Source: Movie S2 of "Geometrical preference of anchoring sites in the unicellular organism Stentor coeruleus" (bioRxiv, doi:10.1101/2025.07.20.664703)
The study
The authors place single S. coeruleus cells in thin, quasi-2D agarose chambers with walls of different shapes, sealed with a coverslip. They film swimming and anchoring to surfaces, and examine whether surrounding geometry affects behaviour.

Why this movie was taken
It is the authors' example of a cell in what they call the steady swimming state, used to obtain a swimming trajectory. One untreated cell, collected from a river in Japan and cultured, is filmed in brightfield under dim red light, chosen to avoid responses to light. There is no fluorescent marker. Single panel. The black line is an overlay marking the chamber boundary, including rod-like structures protruding inward from the outer wall; this looks like the chamber designed with different corner angles, but the legend does not say which. Methods give 4 frames per second; the printed clock runs from 0 to 60 s. Playback 4× speed. Scale bar 1 mm.

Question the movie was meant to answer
How does a cell in this state move through the chamber, and how does it behave around the walls and protruding structures?

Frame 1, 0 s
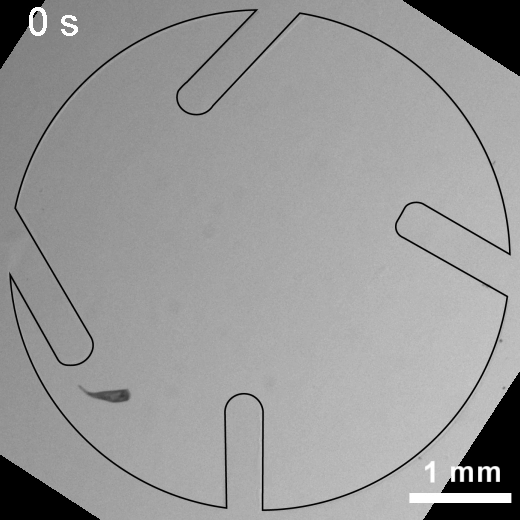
The system is one Stentor coeruleus cell, a giant ciliate that can either swim freely or anchor and feed. At its broad anterior end, a band of membranelles (fused cilia) surrounds the oral region and drives feeding currents. Rows of body cilia run lengthwise to the narrow posterior, where the holdfast attaches. In Stentor generally, coordinated ciliary beating propels the cell anterior-first, usually with rotation about its long axis. Contractile myonemes can shorten it in milliseconds, and cortical microtubule bundles help it re-extend. Its pigment, stentorin, underlies light avoidance, hence the dim red illumination.

The thin chamber, about 5 mm across, largely restricts travel to a plane, while the rods create open passages and corners of differing sharpness. The experiment asks whether a swimming cell follows, turns from or lingers at these boundaries, and so which places it samples before any anchoring.

Now the cell is about 0.5 mm long and moderately extended, its dense broad front tapering to a thin, slightly bent tail. It is therefore neither contracted into a ball nor opened into a feeding trumpet. It lies in open fluid near a rod tip with no visible wall contact, so it is probably swimming, broad end leading toward the neighbouring rod, though a single frame cannot show motion.

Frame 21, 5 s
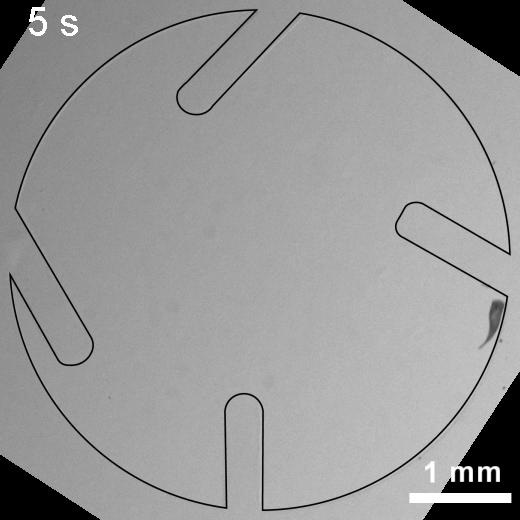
The cell is swimming steadily, broad anterior end first, which confirms the earlier inference about its heading. Its body cilia and membranellar band probably share the propulsion. It crosses about 3.5 mm of chamber at roughly 0.8 mm/s, about one and a half body lengths per second, passing close to the neighbouring rod's tip without visibly slowing, turning toward it or attaching. The silhouette of its front and the bend of its tail vary along this gently wavering path, consistent with rotation about the long axis, though no surface landmark proves it.

On reaching the outer wall, the cell swings through most of a right angle within about a second and lies alongside it, now heading into the wide corner at the next rod's base. It stays extended, with no sign of contraction or backing up, so the wall has probably redirected it through contact and near-wall fluid forces. A brief change in ciliary beat could also contribute. Its tail is free, so this is not anchoring.

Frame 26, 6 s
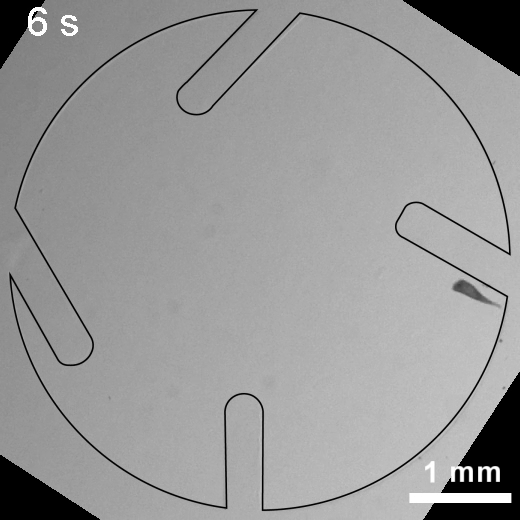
The cell swims into the wide corner and comes out along the rod, without stopping or attaching. Over just over a second its anterior meets the rod's flank near the base, slides along it and turns through about 85°, leaving the body nearly parallel to the rod and heading toward its tip. The front slows to roughly 0.2–0.4 mm/s in the corner, about half its open-water speed or less, then speeds up as it leaves. Meanwhile the tail swings over to the outer wall and is drawn up along it, so the holdfast shows no lasting grip.

The cell never backs up or shortens. In Stentor, a strong touch can trigger contraction, and re-extension takes seconds, so a full contraction would have been seen; this contact was probably below threshold. With little inertia at this scale, forward ciliary thrust against the rod could produce the turn passively, although locally altered beating, including in the membranellar band, cannot be excluded.

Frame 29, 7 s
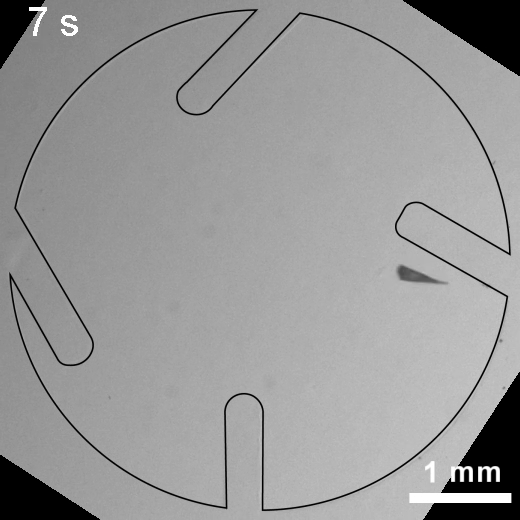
The cell leaves the rod and returns to open-water swimming. Its front speeds up from about 0.6 to 0.9 mm/s, so the slowing in the corner was temporary. Propulsion recovers as soon as there is free fluid ahead, suggesting that the wall obstructed the cell rather than switching it into a slower or attaching state.

The cell does not follow the rod to its tip. It heads out at roughly 15° to the flank, and the gap roughly doubles to about a quarter of a millimetre. The turn therefore carried slightly past parallel, perhaps because of the cell's asymmetric front, its curved swimming path or flow near the wall; an active steering response is also possible.

The tail pulls clear of the outer wall at once, curves, then straightens while body length stays near 0.5 mm. This fits rotation of a bent body or passive flexing, with neither holdfast grip nor contraction.

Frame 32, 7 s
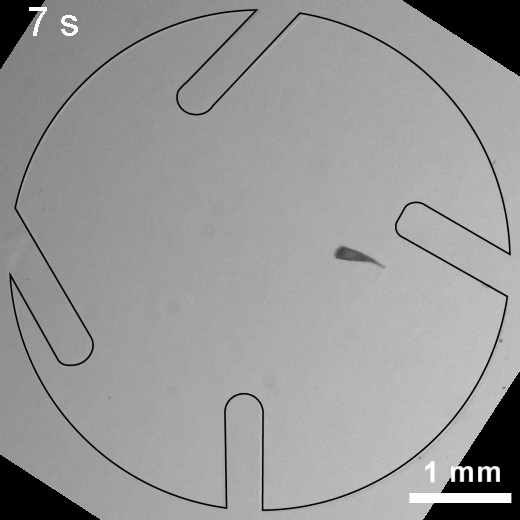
The cell has settled back into cruising and carries its new heading into open water. Its front advances at a nearly constant 0.8–0.9 mm/s, matching its pace before the collision, so the recovery from the corner is complete, with no visible after-effect on propulsion. At this scale, drag would stop a coasting cell almost at once, so the steady speed means the cilia are driving it continuously.

The path is nearly straight, still diverging from the rod by about 10–15°. The whole cell, tail included, passes the tip without curling round it. The rod set the direction during contact but does not hold the cell afterwards, which argues against persistent wall-following here.

Body length stays near 0.5 mm while the tail's curve reverses and the front's outline shifts from oblique to rounder. As the path does not bend with the tail, this probably reflects an asymmetric body rotating about its long axis rather than steering, although passive tail flexing remains possible.

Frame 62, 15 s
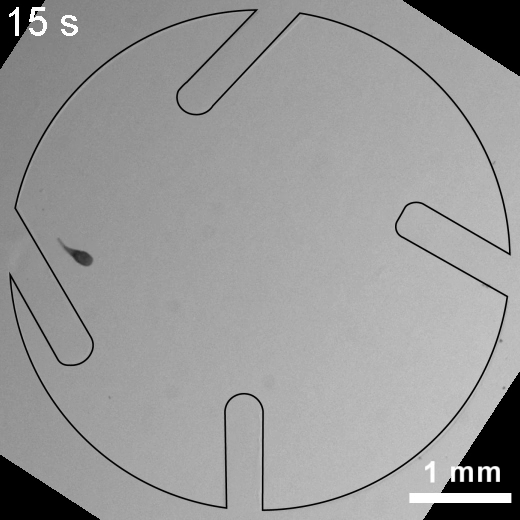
The cell makes a second wall encounter, and this one turns it back almost completely. It cruises across at about 0.9 mm/s and meets the outer wall beside the wide corner at a rod's base. There it first deflects up the wall, then reverses its turn and pivots nearly in place, its front creeping at about 0.2 mm/s. It swings past the corner at a steady 50° per second and leaves pointing into open water, having turned about 190° in under four seconds.

The cell also looks different. Over about 1.75 s it shortens in projection from 0.55 to 0.42 mm with a rounder, denser front, and stays so while swimming at only 0.3–0.4 mm/s. Its maximum width stays near 0.15 mm, so its projected area falls by about a quarter; a contracted cell of the same volume should widen. Myoneme contraction in Stentor takes milliseconds, and was rarely seen in swimming cones (PMC9663998). The broad front has therefore more likely tilted or bent out of the plane, perhaps against floor or lid; a weak, slow contraction remains possible.

It keeps turning after a gap of over 0.3 mm has opened from the rod, which passive redirection by that wall explains less well. Drag on a front pressed to floor or lid, or uneven ciliary beating, could continue the turn; no whole-cell retreat is visible. The tail moves freely, so the cell has not anchored.

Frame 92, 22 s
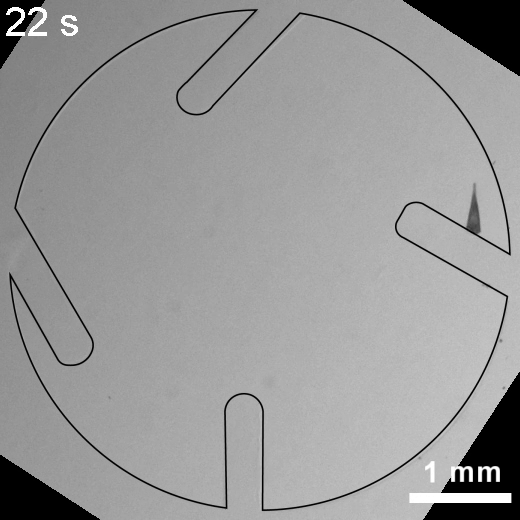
The cell regains its stretched outline and cruising speed after the second wall encounter, so that disturbance was temporary. It first turns left by about another 80° while creeping at about 0.3 mm/s, up to 0.8 mm from any side wall. The turn keeps the same direction and rate as at the wall, so one continuing cause is likely: a front still tilted against floor or lid, uneven ciliary beating, or a strongly bent tail skewing the path. The projected length then returns from 0.42 to 0.54 mm in about one second as the flat anterior edge swings back into view, and speed reaches 0.8 mm/s by 17 s. Contracted Stentor recover their cone shape with a time constant of about 16 s (PMC9663998), so return of a tilted front to the chamber plane fits better than re-extension.

It then curves right, and its front grazes a rod tip and passes round it without slowing much. At the outer wall it swings parallel within about a second, again with little loss of average speed. It turns slightly beyond the wall's curvature and draws away, as after the first corner. Now its broad anterior abuts a rod flank near a sharp corner, straight tail free: a new collision, not holdfast anchoring.

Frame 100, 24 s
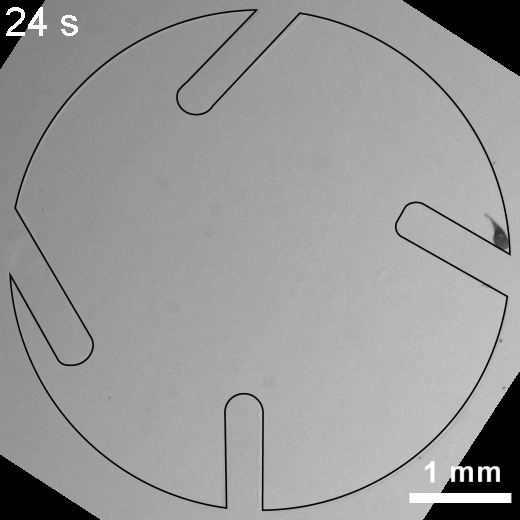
The cell drives itself into the sharp corner and stalls there, because this time the rod steers it inward. Its front first presses against the flank, slightly past the drawn boundary (perhaps indented gel or an overlay offset). It then slides toward the rod's base at about 0.25–0.4 mm/s while the body pivots roughly 35° toward parallel with the rod. Unlike in the first corner, this turn leads to a dead end of about 60°, where the blunt front meets the outer wall and stops for most of the last second.

The tail keeps advancing behind the stalled front, curving as the front rounds up and the cell goes from about 0.5 to 0.4 mm in projection. Forward beating therefore probably continues, wedging the cell in. Shortening spread over about two seconds is far too slow for a full myoneme contraction, and the front widens by barely a twentieth while the projected area drops by about a fifth. As in the second encounter, tilt or bending out of the plane fits best, here probably forced by thrust against the obstructed front, though weak graded contraction is possible. The tail remains free, so this is a stall at the front without holdfast anchoring.

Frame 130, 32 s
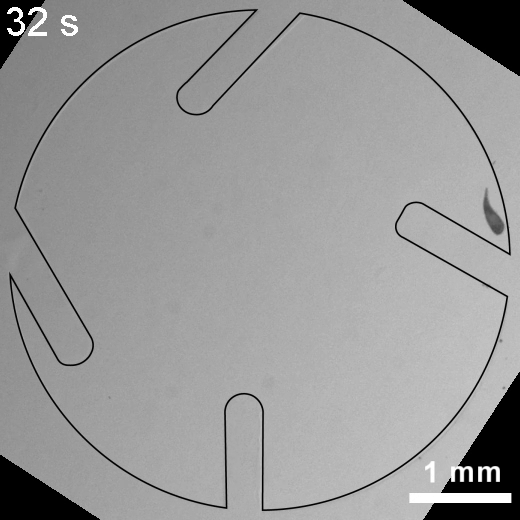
The cell is still trapped in the sharp corner, but it now backs off as well as pressing in. By 26 s it withdraws tail-first from the tip, then creeps forward and wedges in again around 29–31 s. By 32 s it has backed out once more, its front about 0.15 mm from where it stalled. It never turns round, so the broad front still points into the dead end.

These are this movie's first clear retreats: front and tail move backward together, at up to about 0.3 mm/s. Because coasting and elastic rebound die out almost at once at this scale, moving the whole cell backward probably takes reversed ciliary beating. In Paramecium, touch can trigger a calcium-based action potential that reverses the cilia and backs the cell away (PMC8208649); front contact is a plausible trigger here too.

The cell lengthens to about 0.5 mm on leaving the tip and shortens gradually while pressing, without broadening. That favours tilt or bending of the wedged front, although weak contraction remains possible. Its tail moves freely: confinement, not holdfast anchoring, explains this long stay.

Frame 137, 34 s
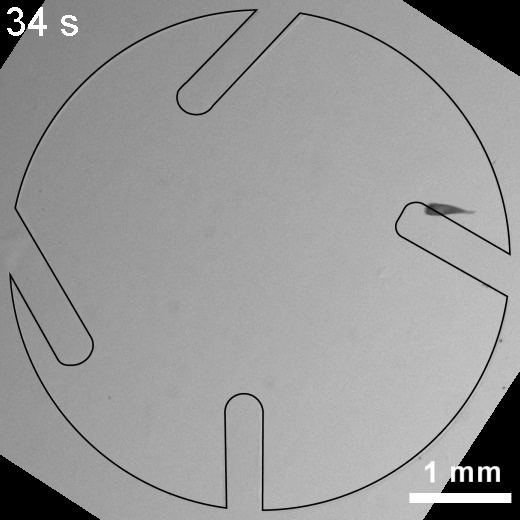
The cell escapes the sharp corner after roughly ten seconds by combining retreat with a turn. It first backs up a little farther, still mostly facing the dead end, while its front swings away from the outer wall. The body pivots more than 50° before the front reaches the rod's drawn edge. Steering by the rod therefore cannot explain the first half of the turn; reversed or uneven ciliary beating probably contributes. This resembles the back-up-and-turn avoidance response of other ciliates.

The tail meets the outer wall and nearly stops as the front swings, perhaps acting as a pivot, then pulls free, so the holdfast keeps no grip. Forward swimming resumes, with the front rising from about 0.2 to 0.8 mm/s and the turn exceeding 100°. The cell stays near 0.5 mm long, so propulsion recovers without contraction.

The front now travels nearly parallel to the flank toward the rod's tip, although it overlaps the drawn rod. This suggests guidance by a real edge lying inside the outline or by indented gel, though slipping past the rod above or below cannot be excluded.

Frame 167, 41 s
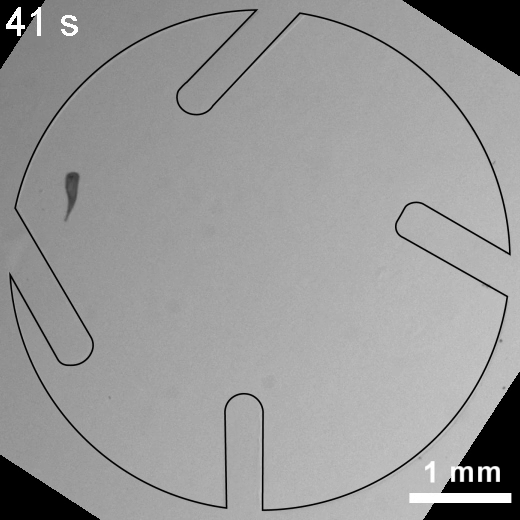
The cell recovers fully from its ten-second trapping, cruises straight across the chamber, then turns out of a wide corner without getting stuck. After leaving the rod's tip it holds about 0.8–0.9 mm/s for nearly four seconds, so the long wedging and retreat left no visible deficit in ciliary propulsion. Its tail curve varies while the path bends only gently, again fitting an asymmetric body rotating as it swims.

At the corner its front slows to about 0.3 mm/s and swings through more than 110° in about 2.5 s, first toward the outer wall and then off it. In the last second the front moves mostly sideways, opening a gap of nearly half a millimetre, while the tail shifts about 0.1 mm backward. Forward thrust deflected by the wall would not do this, so brief reversed or uneven ciliary beating is likely, a quicker version of the back-up-and-turn escape. The body stays near 0.5 mm long and the tail remains free, so neither strong contraction nor anchoring is involved. The open angle probably leaves room to pivot at once.

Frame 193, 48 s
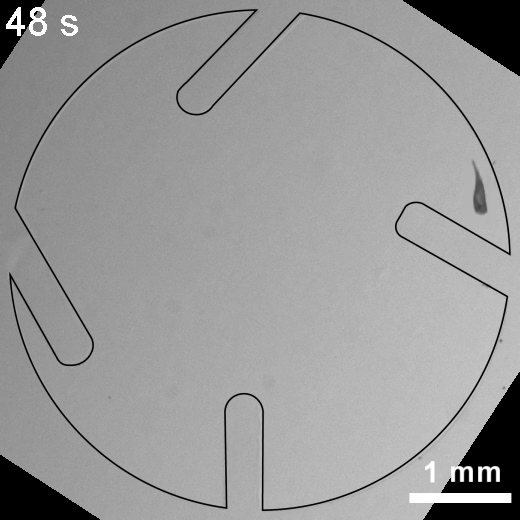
The cell completes its wide-corner escape, cruises across the chamber again, and is now steered by the outer wall back toward what appears to be the same corner of about 60° that trapped it earlier. In the first second or so it finishes turning away from the wall by about 70°, while picking up speed in open fluid. It then holds a nearly straight course at about 0.8 mm/s, so the manoeuvre left no visible deficit in propulsion.

At the far wall it turns about 55° as its front comes close, then another 45°, ending parallel to the wall but about 0.2 mm away. It loses little speed and stays about 0.5 mm long, so this glancing encounter fits passive redirection, without detectable reversal or contraction.

The cell now faces the narrowing space with its front still clear of both sides. The earlier trapping has not kept it away, although one return cannot test memory. Its tail moves freely, so it is swimming, not anchored.

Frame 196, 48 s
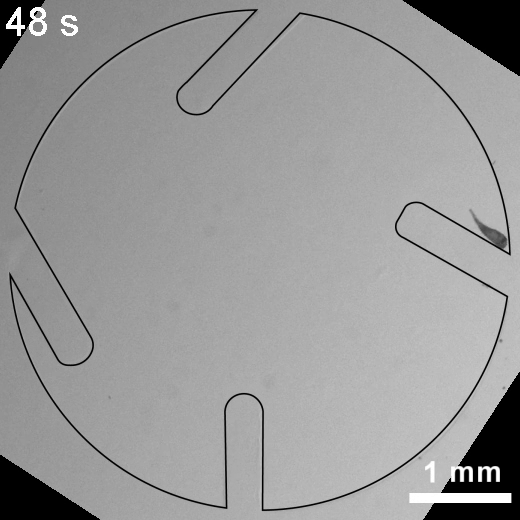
The cell drives itself back into the roughly 60° corner, steered again by the rod. In three-quarters of a second its front, still cruising at about 0.85 mm/s, meets the rod's flank at more than 50°, then slides toward the rod's base. It turns inward rather than out toward the rod's tip and slows to about 0.2 mm/s as it nears the outer wall. The turn starts at contact and aligns the front with the rod, so forward ciliary thrust against a surface probably explains it without active steering.

The tail still advances at about 0.45 mm/s, faster than the front, so the body bends and its end-to-end length drops slightly below 0.5 mm. This fits continued forward beating against an obstructed front, with bending enough to explain the small shortening. The cell shows no backing or rapid contraction, and its free tail rules out holdfast anchoring. Entry closely resembles the earlier trapping, but whether the cell stalls remains open.

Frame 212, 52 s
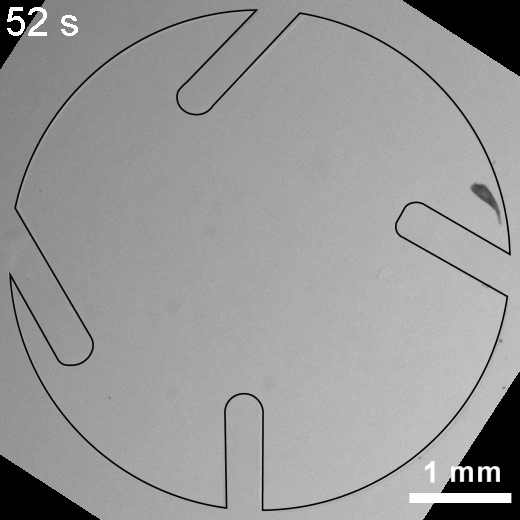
The cell answers the open question by turning round inside the roughly 60° corner, escaping in about four seconds rather than ten. It never visibly backs out. Its front creeps from near the tip up the outer wall at about 0.1 mm/s, sweeping through nearly 180°, while the tail swings against the rod flank and the body folds into a hook.

Continued forward beating could buckle the flexible cell between the two walls and slide its front toward the opening, though uneven ciliary beating or one-sided myoneme contraction may help. Folding explains most of the temporary loss of end-to-end length. The tail slides slightly along the rod for about two seconds, then swings free: a brief pivot with no lasting holdfast grip, although weak adhesion cannot be excluded.

The straightened cell, again nearly 0.5 mm long, heads out at about 0.5 mm/s. The same corner thus does not dictate one escape; the cell's rotational orientation on entry may matter.

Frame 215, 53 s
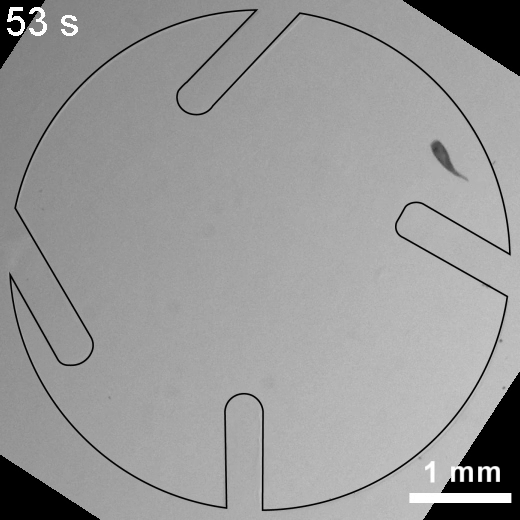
The cell leaves the roughly 60° corner behind and is back at cruising pace almost at once: its front rises from about 0.5 to 0.8 mm/s and holds that speed. The tail follows at nearly the same rate, and its gap to the outer wall widens from less than 0.1 to about 0.3 mm, so the wall contact left no holdfast grip. Folding in the corner therefore did no visible harm to ciliary propulsion, just as after the longer trapping.

The cell heads out between the two walls rather than along either, veering only about 10–15° toward the outer wall as it goes. The tail's curve straightens and then reverses within about half a second, while the front changes from oblique and notched to narrower and rounder. As the path bends little, this again fits a bent, asymmetric cell rotating about its long axis, perhaps by about half a turn, although passive tail relaxation after the fold could contribute. Body length stays near 0.5 mm, with no sign of contraction.

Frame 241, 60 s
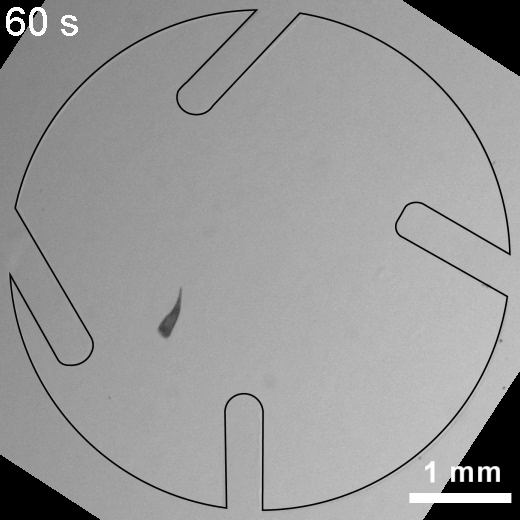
The cell ends the minute still swimming steadily, after a wide corner (about 120°) sends it back into open water with almost no delay. It cruises at about 0.8 mm/s toward a rod's base, then at about 56 s turns some 70° within a second and emerges parallel to the flank, roughly 0.1 mm away. Its front still covers about 0.6 mm in that second, and its tail follows forward, so no retreat or stall is visible. This resembles the first corner more than the later back-up-and-turn escapes: forward ciliary thrust redirected by the rod is probably enough, although a brief beat change or contact could be missed.

The cell then veers about 25° farther from the rod, passes its tip and holds a gently wavering course at 0.8 mm/s, again without wall-following. It remains about 0.5 mm long, its tail free.

Across the minute, this cell repeatedly recovers its cruising speed and never visibly anchors. Its longest delay, nearly 11 s, comes in the roughly 60° corner, but the second visit there (about 4 s) slows it no longer than the wide-corner encounter at 11–16 s (about 5.5 s). How it meets a corner may thus matter as well as the angle, and one cell cannot show whether it prefers such places or is merely trapped there.

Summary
One *Stentor coeruleus* swims anterior-first, presumably driven by its body cilia and membranellar band. A bent, asymmetric body that probably rotates about its long axis keeps a gently wavering course at about 0.8–0.9 mm/s. Walls repeatedly redirect it. At 5–6 s it slides through a wide corner and resumes cruising. From 11 s, at another wide corner, it turns back almost completely, looks shorter and slows, and keeps turning left in open fluid until it recovers by 17 s; its broad front has probably tilted or bent out of the plane. At 22–24 s a rod steers it into a roughly 60° corner, where it alternately presses in and backs off until about 34 s. The retreats probably need reversed ciliary beating. It then crosses the chamber, pivots out of the same wide corner as at 11 s around 39–42 s, and re-enters the roughly 60° corner at 48 s. This time it folds and turns round within about four seconds. A third wide corner deflects it at about 56 s. It never visibly anchors or contracts fully, and cruising speed returns after every encounter.

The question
The movie answers the question clearly for this cell, but only partly for the steady swimming state in general. The cell crosses open water in long, nearly straight or gently curved runs (0–5, 7–11, 17–22, 34–38, 42–48 and 57–60 s). It turns mostly at or near boundaries, often leaving roughly parallel to a wall and then drifting away (7 and 57 s) rather than following it. It does not attach to rods. Delays, counted as time below 0.5 mm/s, vary with the encounter as well as the angle: wide corners slow it for about 1 s or less (5–6 and 56 s), 3 s (39–42 s) and 5.5 s (11–16 s), whereas the roughly 60° corner slows it for nearly 11 s (23–33 s), then 4 s (48–52 s). In an earlier study of this species, cells spent far more time per area in narrow crescents than elsewhere (PMC9663998). Here one cell and two visits cannot separate geometric trapping from preference, or test anchoring.

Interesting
The cell escapes the same corner in two ways: retreat and turn at 32–34 s, folding round at 48–52 s. Rotational orientation on entry could select the route. The difference is clear; its cause is a guess. Many filmed entries, with the oral side tracked at high magnification, would test it.

The cell backs up without full contraction (24–34 s). Front contact may trigger ciliary reversal at a lower threshold than myoneme contraction. Retreat is clear, the thresholds uncertain. Calibrated microneedle touches with high-speed imaging of cilia and calcium would test this.

The cell looks about a quarter shorter and swims at less than half speed after the second encounter (12–16 s), turning left at a steady 50° per second even well clear of side walls. Its width stays constant, and its length returns within about a second, much faster than the roughly 16 s time constant for contracted cells to regain the cone (PMC9663998). A front tilted against floor or lid is therefore likelier than partial contraction, though uneven beating could share in the turn. My confidence is moderate. Simultaneous side-view imaging, with flow tracers and chambers of different depth, would separate these.

